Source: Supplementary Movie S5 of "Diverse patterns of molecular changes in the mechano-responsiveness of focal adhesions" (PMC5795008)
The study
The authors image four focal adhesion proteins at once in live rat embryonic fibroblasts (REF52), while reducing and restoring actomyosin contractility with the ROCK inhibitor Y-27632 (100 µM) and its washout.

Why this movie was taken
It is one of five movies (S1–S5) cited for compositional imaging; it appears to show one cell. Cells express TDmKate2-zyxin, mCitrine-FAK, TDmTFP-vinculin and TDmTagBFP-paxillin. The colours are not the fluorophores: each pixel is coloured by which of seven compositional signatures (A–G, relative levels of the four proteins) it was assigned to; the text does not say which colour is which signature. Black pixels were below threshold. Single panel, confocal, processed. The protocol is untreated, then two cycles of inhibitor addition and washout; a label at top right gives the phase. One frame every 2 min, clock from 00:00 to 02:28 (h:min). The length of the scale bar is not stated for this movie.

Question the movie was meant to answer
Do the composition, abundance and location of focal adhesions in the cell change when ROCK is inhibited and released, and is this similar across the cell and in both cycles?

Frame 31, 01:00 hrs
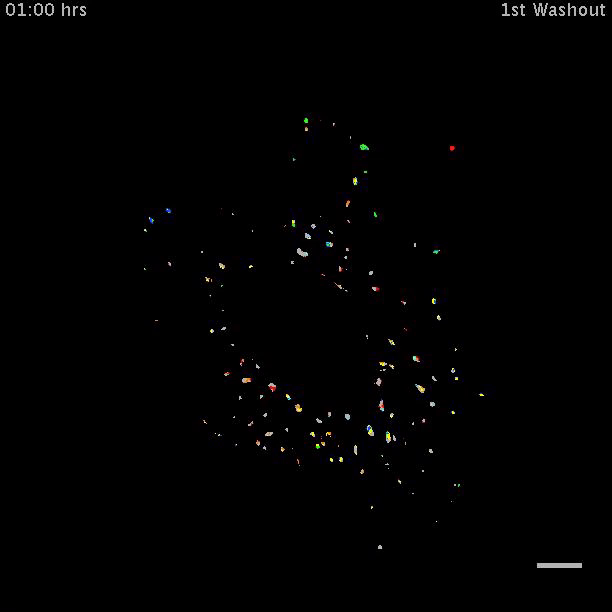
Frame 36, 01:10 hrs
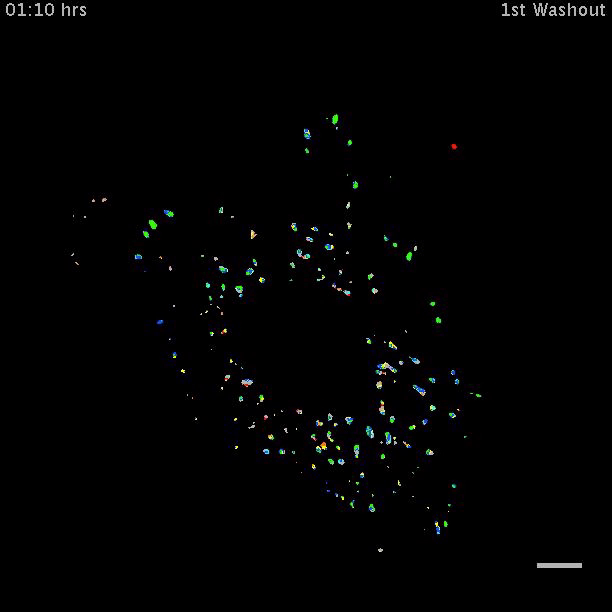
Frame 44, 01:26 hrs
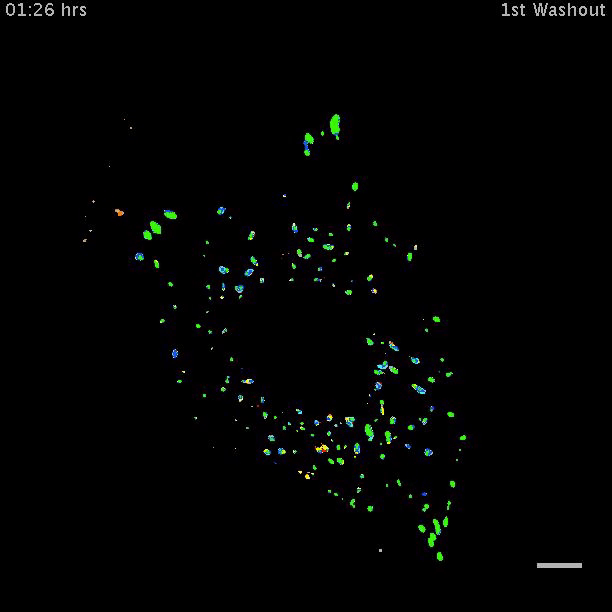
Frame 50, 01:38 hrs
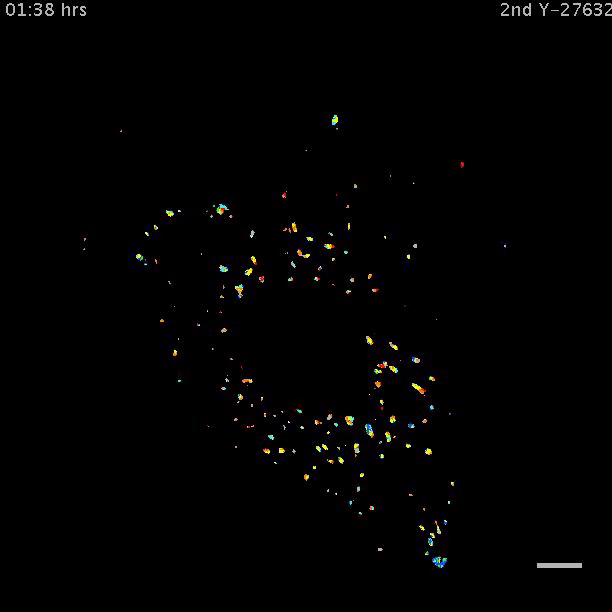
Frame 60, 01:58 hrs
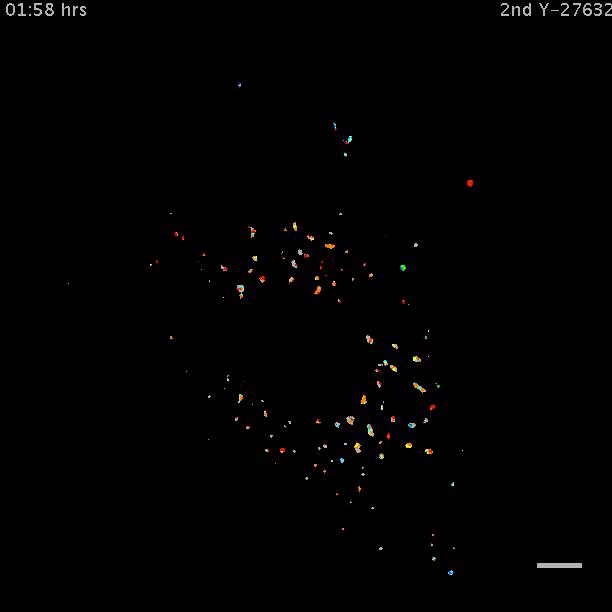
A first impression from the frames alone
Inhibition and washout may act as a ratchet: contacts laid down while relaxed become the next anchoring corner. Seen: during the first inhibition small contacts appear at and beyond the old lower-right corner (about 00:50-01:02). After washout that region becomes a string and then a cluster of large plaques. In the second inhibition tiny contacts again lie further out (01:54-01:58), and in the second washout the cluster forms further along and crosses the field edge. The upper-left corner meanwhile draws inward. Established: ROCK inhibition often favours protrusion and thin extensions. Inference: low tension lets the tip advance and restored tension fixes the advance, so contractility pulses could give net elongation or polarisation.

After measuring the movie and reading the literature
Cell tip advances, but contacts do not ratchet
In one cell a corner reaches further out over two rounds of relaxing and restoring contractility, but only 2 of the 16 large contacts counted at the advanced edge formed where a contact had been seen during relaxation, so the visible contacts do not act as a ratchet there.

The tests that would decide the cause could not be run: no membrane is imaged, and there is no drug-free or constantly inhibited cell for comparison. What can be tested is whether visible contacts made during inhibition mark the next corner.

The outward movement is real, in one corner of one cell. Its lowest contact goes from about y 480 before drug to 556 after the first washout and 611, the field edge, after the second, with drift of only 0.2 px per frame.

The proposed mechanism fails for the contacts one can see. In the first inhibition one conspicuous contact forms about 10 px beyond the old corner and is gone at frame 30, before washout. The seven plaques that make the new corner, about 10 to 60 px further out, are first detected at frames 32-38, and none had a visible predecessor (0 of 7). In the second cycle 2 of 9 outer plaques had one, about what nearby random points give.

Some measurements go the other way. Three further plaques in cycle 1, higher on the right side, did have predecessors. Over all five cells about 67 of 184 outer plaques had one, up to about half in S4, and inhibition-era sites are reoccupied above neighbour level in 9 of 10 cell-cycles. Regrowth of remnants explains this without a ratchet.

The corner was already advancing before drug at 6.6 px per 10 min, against 1.4 in the first inhibition and 7.4 in the second; the largest steps follow washouts, so the advance is not simply steady. I infer, but cannot show, that the edge had extended or was extending with contacts too dim for the threshold, and that restored tension made them visible. Medium exchange may also hide some minutes.

Pointed tips draw inward in 3 of 4 other cells; the lower edge of S4 advances and holds. By eye, some edge extends in the drug and later carries plaques in all four.

The source paper reports disassembly and reassembly, and Fig. 1C shows cohorts of new adhesions around washouts; the parts read do not discuss tip advance. The nearest paper opened, Martin et al. 2016 (PMC4766498), used the same cell line and drug: protrusion, remnant adhesions, and focal adhesions re-forming from those remnants after washout, with edge retraction. All that remains new is retained advance in one corner of one cell that was already advancing. I score it low.

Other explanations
1. Ratchet, where contacts laid down while relaxed become the next anchors (about 7% for this corner). For: outer inhibition-era contacts are reoccupied at the end of washout more than neighbours in 9 of 10 cell-cycles (0.24-0.57 against 0.08-0.33; exception S3 cycle 1, 0.18 against 0.22); about half of outer plaques in S4 and in S2 cycle 1 had a predecessor; site (424,572) in S5 is reused. Against: 0 of 7 plaques in the new corner in cycle 1 and 2 of 9 in cycle 2. Modest reuse is also expected if remnants simply regrow.

2. Steady drug-independent advance alone (about 10% as sole cause). For: untreated rate (6.6) is close to that of inhibition 2 (7.4). Against: 1.35 in inhibition 1, and the steps follow washouts.

3. Threshold or timing effect as main source of the steps (about 8% as sole cause; likely contributes). For: threshold hides dim contacts and bleaching correction holds total intensity constant; frame overlap dips to 0.62-0.65 at frames 16, 31, 47 and 61, so medium exchange may hide minutes; Fig. 2A spaces the first drug and washout about 38 min apart, against 30 on the movie clock. Against: cannot create the net change of position.

4. Stage drift: rejected.

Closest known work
PMC4766498 (Martin et al. 2016, Sci Rep; opened, passages read). Same: REF52 cells, 30 min Y-27632 pulse and washout, one frame per 2 min; the drug causes protrusion and dissolution of focal adhesions 'leaving only small remnant adhesions'; after washout 'focal adhesions were again formed from the remnant adhesion templates'. Different: the edge retracts on washout, the marker is VASP, and no second cycle appears in the passages read. Left as new: only that one corner of one cell keeps its advance over two cycles, with most corner plaques lacking a visible template.

PMC3396643 (opened, passages read). REF52, blebbistatin washout: lamellipodia protrude vigorously for several minutes while contractility recovers, and focal complexes form and mature. Fits plaques at new sites after washout. Different drug, no repeated cycle in the passages read.

PMC4167701 (abstract only, a check, not opened): filopodia adhesions in rat embryonic fibroblasts mature through local lamellipodial advance and retraction.

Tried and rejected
Drift as a cause. Sector extents in all five cells: debris-contaminated, not used for S5 rates. First tip curve: its outermost contact before washout was the static speck at (380,546); redone without it. A check mis-split S3's phases (spurious label change at frame 32); its S3 rows are replaced by a check. Searches for a contractility-pulse ratchet gave no direct match. Not possible: membrane tracking, drug-free and constant-drug controls.

